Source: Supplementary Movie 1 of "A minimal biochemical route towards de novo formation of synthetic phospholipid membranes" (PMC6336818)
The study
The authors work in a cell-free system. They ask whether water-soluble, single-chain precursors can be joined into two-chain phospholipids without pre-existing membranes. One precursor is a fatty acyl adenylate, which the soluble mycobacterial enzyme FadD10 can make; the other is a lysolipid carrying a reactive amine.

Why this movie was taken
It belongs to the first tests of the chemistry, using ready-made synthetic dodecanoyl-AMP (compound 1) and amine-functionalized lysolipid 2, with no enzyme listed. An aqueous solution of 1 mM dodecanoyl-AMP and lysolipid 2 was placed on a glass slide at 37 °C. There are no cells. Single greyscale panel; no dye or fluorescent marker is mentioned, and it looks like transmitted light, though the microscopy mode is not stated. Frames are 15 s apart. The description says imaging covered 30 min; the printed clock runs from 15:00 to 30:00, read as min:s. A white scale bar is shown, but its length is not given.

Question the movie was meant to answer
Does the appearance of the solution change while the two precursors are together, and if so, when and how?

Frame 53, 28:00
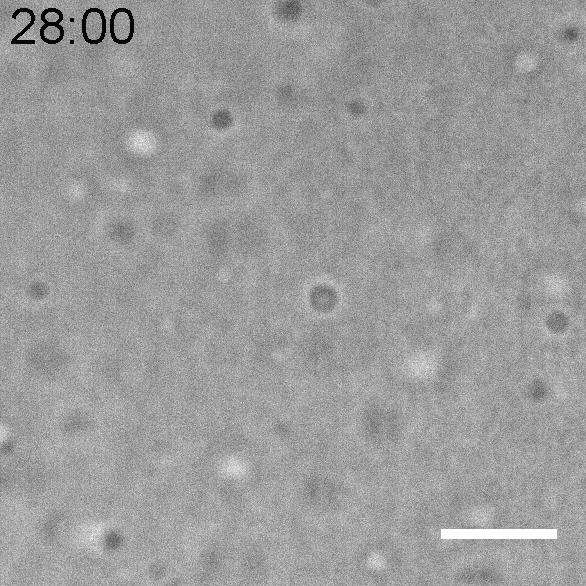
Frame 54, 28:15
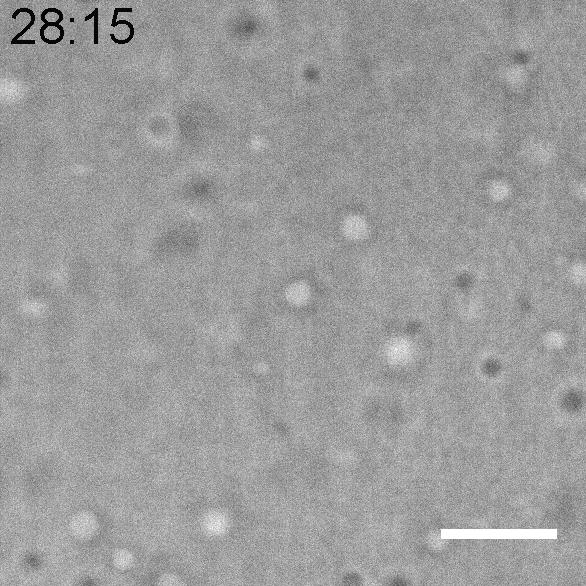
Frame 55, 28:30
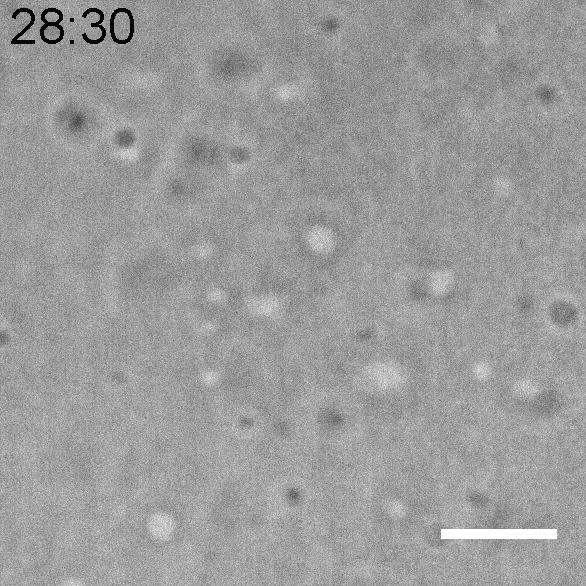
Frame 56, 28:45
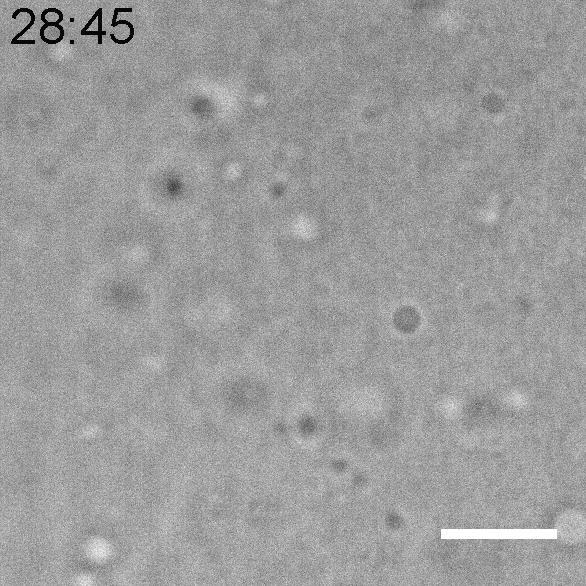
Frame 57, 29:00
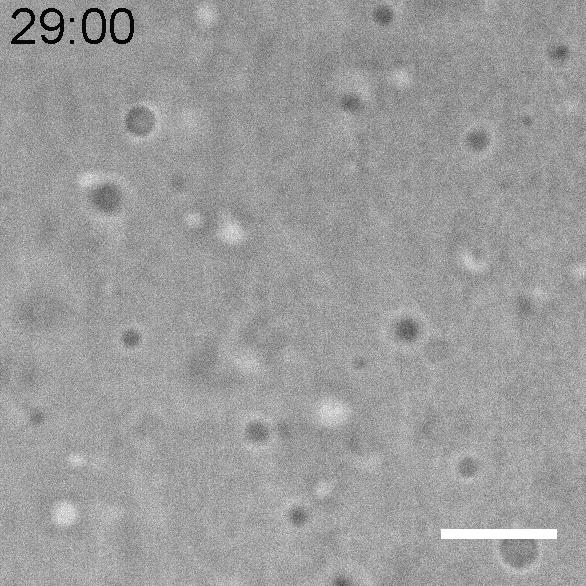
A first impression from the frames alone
Candidate tracks suggest one body can change from dark-rimmed to bright disc, and from bright disc to faint ring. Frames: the dark-rimmed body at 28:00 has a bright disc of similar width about a quarter bar to its left at 28:15, then a broader bright blur another quarter bar on at 28:30. Other bright bodies shift by comparable leftward amounts over the last step. Separately, a sharp bright disc at 29:45 has a thin bright ring of similar size about half a bar to its left at 30:00, roughly where the local drift would carry it. Established knowledge: weakly refracting spheres reverse contrast and show rings through focus. Inference: rimmed, dark-filled and bright bodies may be one population seen at different depths. That would undercut using rim appearance to separate vesicles from droplets. The identities are tentative at 15 s spacing.

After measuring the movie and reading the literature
Dark and bright spheres may be focus effects
The dark-rimmed discs, bright discs and faint rings in this vesicle-forming solution can be explained as one kind of transparent sphere seen at different heights, but the movie is too slow to prove that any sphere changed its look, and a count of linked spheres showed no detectable switching.

When dodecanoyl-AMP and lysolipid 2 are together, the clear solution fills with micron-sized spheres from about 23:45. They appear as dark-rimmed discs, bright discs and faint rings. The first reader proposed one population at different depths, with two bodies changing look between frames.

What failed comes first. Neither of the two named tracks can be proven at 15 s spacing, and there is no z-stack. A test for switching across all bodies was negative: after halos and close neighbours were removed, strong same-polarity links stayed far above chance (39.9 against 15.9±4.1) but cross-polarity links did not (13.3 against 14.6±3.6). A control with half the bodies flipped would have been detected. An earlier positive result did not survive this check. Most linkable bodies keep their polarity over 15 s.

What is seen is solid. The frame 53 body is dark with a bright halo, the frame 54 disc is roughly its inverse at similar radius, and the frame 61 ring has almost no interior contrast. A common drift of about (-42,+16) px per frame exists. The 28:00 to 28:15 step fits a neighbouring body's motion. The 29:45 to 30:00 step is ambiguous, with a rival successor. One further pair, a large bright disc at 28:45 and a dark disc of nearly equal radius at 29:00, follows the drift and has near-inverted profiles, but was matched by eye.

The optical explanation remains the best, at about 70%. A simulated weak solid sphere in brightfield runs from dark disc through faint ring to bright disc, and solid spheres fit 5 of 6 measured bodies at r2 0.93-0.95 with opposite defocus for dark and bright. Against it, the ring itself fits poorly (0.74), polarity persists although diffusion in 15 s should be large enough to change it near focus (bar assumed 10 um), and the microscopy mode is unstated. Two kinds of body with opposite contrast are not excluded.

The paper uses this movie to show vesicle formation; the dye picture of the same reaction shows filled or blurred discs. I found no argument from rim appearance for the reading to undercut. The optical principle is published for small beads (PMC3928359).

What is left is a caution for this movie: rim or fill alone should not be used to call a body a vesicle or a droplet. A z-stack of single bodies with a membrane dye would decide it. Ordinary optics, unproven tracks, low interest.

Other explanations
(1) Two coexisting kinds of body with opposite contrast: about 20%. For: polarity persists. Against: similar, nearly inverted profiles and overlapping radii of sharp bright and dark bodies (medians 10 and 12 px).
(2) Chance matches of different bodies (concerns the tracks, and is compatible with a depth explanation of the classes): about 50% that this accounts for all three candidate pairs. For: 15 s spacing, about 27 strong bodies per frame, diffusion comparable with drift. Against: radius and drift agreement for 53-54 and 56-57.
(3) A real change of the body, such as filling or emptying: under 3%; nothing requires it.
(4) Stage or focus jump: under 3%. Both polarities coexist in frames 53-61 and the fixed speck is stable.
(5) Phase contrast instead of brightfield: about 15%. The supplement mentions phase contrast on the BX51. In the one optical setting simulated, contrast was greatest at focus and symmetric on both sides, which does not suit a faint ring; depth could still change polarity.

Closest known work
PMC3928359 (opened at passages): in brightfield, phase objects are nearly invisible at exact focus and the central lobe of a transparent bead changes from negative to positive with defocus. Same principle; it uses 100-nm polystyrene beads, not micron-sized lipid bodies. Left as new: nothing in principle, only its likely application to this movie. PMC6336818 (source, opened): same sample, no focus analysis. PMC6381169 (not opened, abstract): vesicle to sponge-droplet transition seen by confocal; bears on vesicle-or-droplet identity only.

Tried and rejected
The first cross-polarity co-drift excess was not robust: it vanished for strong bodies once halos and close neighbours were suppressed. Because genuine near-neighbour bodies are also removed, this test is conservative. Strict isolation left 2-14 bodies per frame, with 3 same and 0 cross links, too few to use. Per-step drift maps were noisy. Phase contrast, one setting, did not give a faint ring at focus. The automatic sharp-disc census missed the clipped 56-57 pair, so no chance value is given. Absolute contrast was not used because display scaling is unknown.

